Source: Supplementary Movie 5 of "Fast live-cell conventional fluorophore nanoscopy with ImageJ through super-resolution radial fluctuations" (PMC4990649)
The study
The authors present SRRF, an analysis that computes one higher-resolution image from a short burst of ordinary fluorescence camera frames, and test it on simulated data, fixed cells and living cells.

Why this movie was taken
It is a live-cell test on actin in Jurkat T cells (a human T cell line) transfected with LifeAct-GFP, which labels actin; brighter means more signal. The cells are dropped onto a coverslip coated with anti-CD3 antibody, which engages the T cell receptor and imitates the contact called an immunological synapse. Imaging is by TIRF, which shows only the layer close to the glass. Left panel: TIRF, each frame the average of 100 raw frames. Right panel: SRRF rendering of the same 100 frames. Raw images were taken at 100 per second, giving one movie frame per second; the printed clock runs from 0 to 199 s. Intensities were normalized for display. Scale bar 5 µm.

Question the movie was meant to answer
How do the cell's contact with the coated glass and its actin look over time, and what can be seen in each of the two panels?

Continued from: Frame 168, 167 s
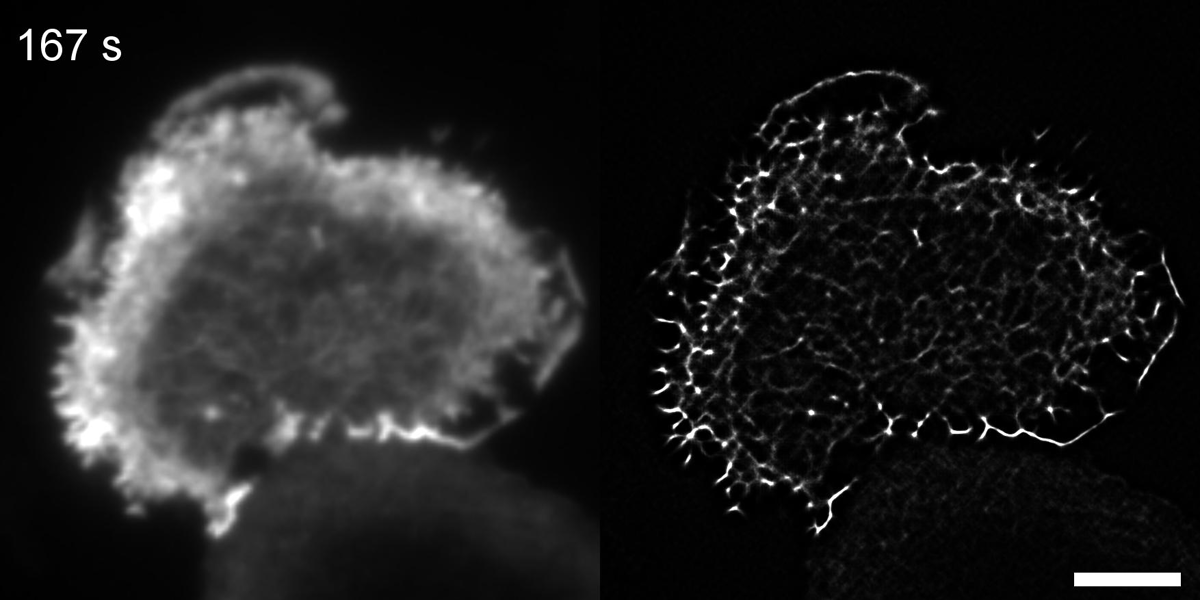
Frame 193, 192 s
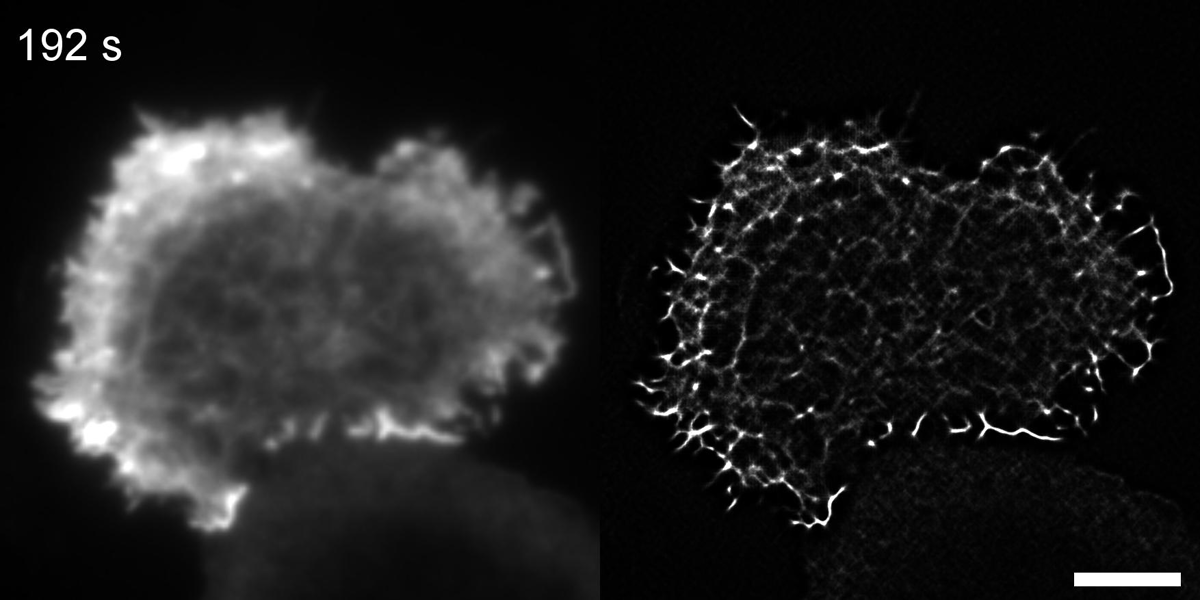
The upper T cell keeps its attached actin ring while the unsupported lamella around it turns over again. The front's hooked arc thins, fragments and is gone by 184 s, most of its pocket still empty, which favours lifting or retraction over attachment. Only the corner at its base fills, where the band squares off and sends out spikes, probably filopodia. On the free side, the last fragment of the earlier rim stretches into a long thin arc by 175-180 s that glides outward, thins and nearly vanishes, while patches behind it merge with the band. An edge can thus travel on for seconds with little contact behind it. The angular rim breaks from the bar beside the neighbour by 171 s, and the core fringe then fills part of that pocket with short lobes. A rounded lobe pushes out about 1 µm from the far shoulder from 180 s, though the cleft persists.

Curved strands inside the band become clearer from 180 s, now following its free-side border and staying nearly in place. Their concentric course, traced as a line by SRRF, fits the arcs that encircle the centre in other Jurkat synapses (PMC4956410), though myosin is not labelled. The lower cell is unchanged.

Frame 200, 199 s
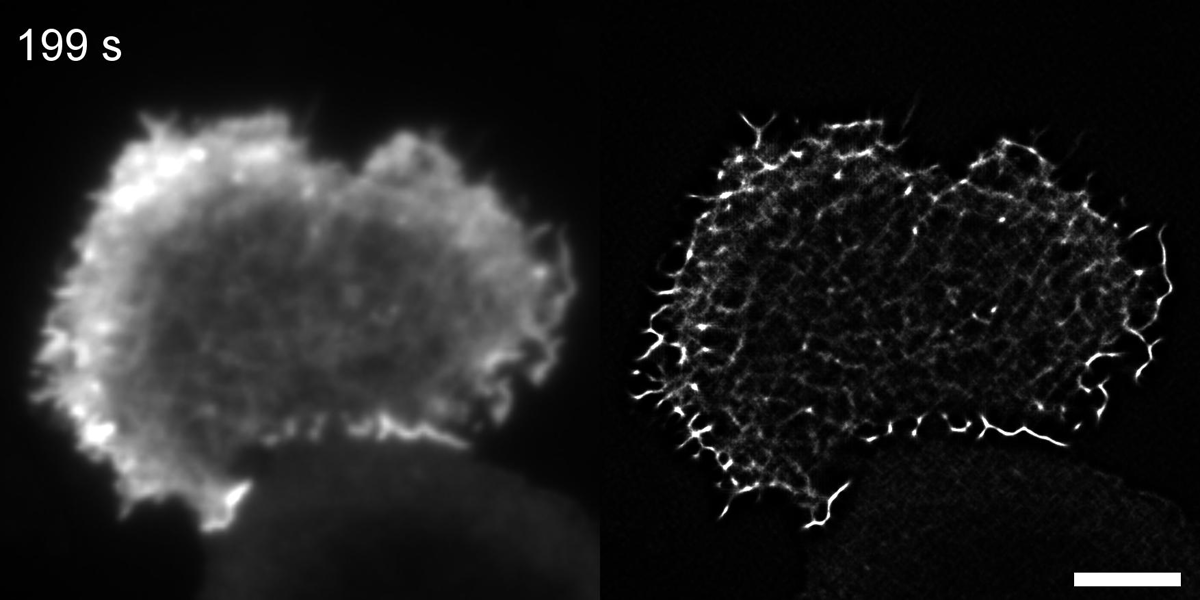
The upper T cell ends the movie still turning over its margin around a contact that has stopped growing, its actin-rich area level at about 400 µm² since roughly 165 s. Jurkat cells on anti-CD3 glass reach constant size 3-7 min after touching down (PMC4956410), so this plateau is plausible, but it is too brief to call a steady state. On the free side, the curved strand inside the actin band persists to about 197-198 s and is hardly distinct at 199 s, as the band's inner border softens. If it is an actomyosin arc, it is short-lived and probably disassembles or merges with neighbouring actin. SRRF loses it as a continuous line, while TIRF shows the haze that replaces it.

The band brightens steadily at the corner between front and free side, by about 15% relative to the neighbouring cell, while the rest of the front holds level, perhaps through local Arp2/3-driven assembly. Marginal spikes there become hooked, and one at the front forks, consistent with filopodia or small folds buckling. The front edge fills into a straighter rim, and SRRF outlines small loops behind it and in the far-shoulder lobe. Near the neighbour, the angular rim becomes wavy while the bright bar persists. The cleft and the lower cell barely change.

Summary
A Jurkat T cell landing on anti-CD3 glass turned patchy contact into a spread, ring-organized one. In T cells generally, receptor signalling drives Arp2/3-branched actin at the margin while the centre thins; LifeAct-GFP showed that layout emerging. The upper cell's actin-rich contact grew from about 60 to 400 µm², ending about 26 × 21 µm. A first advance with filling behind it (0-25 s) gave way to patchy probing (25-75 s), as strands flowed inward at 25-50 s and the core lost about half its actin relative to the neighbouring cell. A second wave (75-115 s) sent rims out at about 0.1 µm/s; foci and strands behind them often merged with the core, while many outer rims vanished. A band formed by 115 s, became a nearly complete ring by 142 s and was clear by 167 s. Contact area then stayed level while the margin turned over, too briefly to establish a steady state. The lower cell kept its band-and-centre layout, and its ragged edge smoothed over the first minute or so. Its fading on screen partly reflects display scaling, since the upper cell's ring increasingly outshone it; true actin loss or bleaching cannot be judged.

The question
The movie answers this clearly for layout and partly for mechanism. Contact went from dense actin beside an outlined dark area (0 s), through a meshed core with separate patches (75 s), to a marginal band (115 s) and a ring around a dimmer centre (142 and 199 s). Relative to the neighbour, the core thinned before 75 s; later contrast came from actin gained at the ring. Inward flow was clear at 25-50 s but weak and uneven in the late ring. TIRF shows breadth, haze and relative brightness within a frame, so the ring is plainest there. SRRF resolves strands, loops, spikes and thin rims, but reduces broad lamellae to lines and beads; its mesh cannot be taken as single filaments. Because only near-glass actin is visible, neither panel separates membrane lifting from actin loss, or fully separates touchdown from polymerization.

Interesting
1. The lamella seems to arch and attach at points: rims lead, and foci or strands then fill dark pockets behind them on two sides (81-103 s and 128-140 s). One pocket gained actin across nearly 2 µm in about 4 s (108-112 s), several times faster than rims advance, which favours touchdown. Confidence is moderate. A membrane dye with interference reflection or multi-angle TIRF would measure the gap; Arp2/3 inhibition would test whether filling needs polymerization.

2. The neighbour-facing edge stalls and follows the neighbour's border, while other sides advance. Spots there join into a bright actin bar that lengthens from under 2 to over 5 µm between 128 and 167 s. This could be simple obstruction, a fold or cell-cell adhesion. The stall is clear, its cause uncertain. Isolated and paired cells could be compared, with two-colour membranes and adhesion blockade.

3. Curved strands appear inside the ring by 167 s, clearest from 180 s and hardly distinct at 199 s. They may be short-lived actomyosin arcs, which other Jurkat synapses show (PMC4956410), but these stay nearly in place. Confidence is low to moderate, as SRRF can sharpen dense actin artificially. Co-imaging myosin IIA, with myosin and formin inhibition and an independent super-resolution method, would test this.

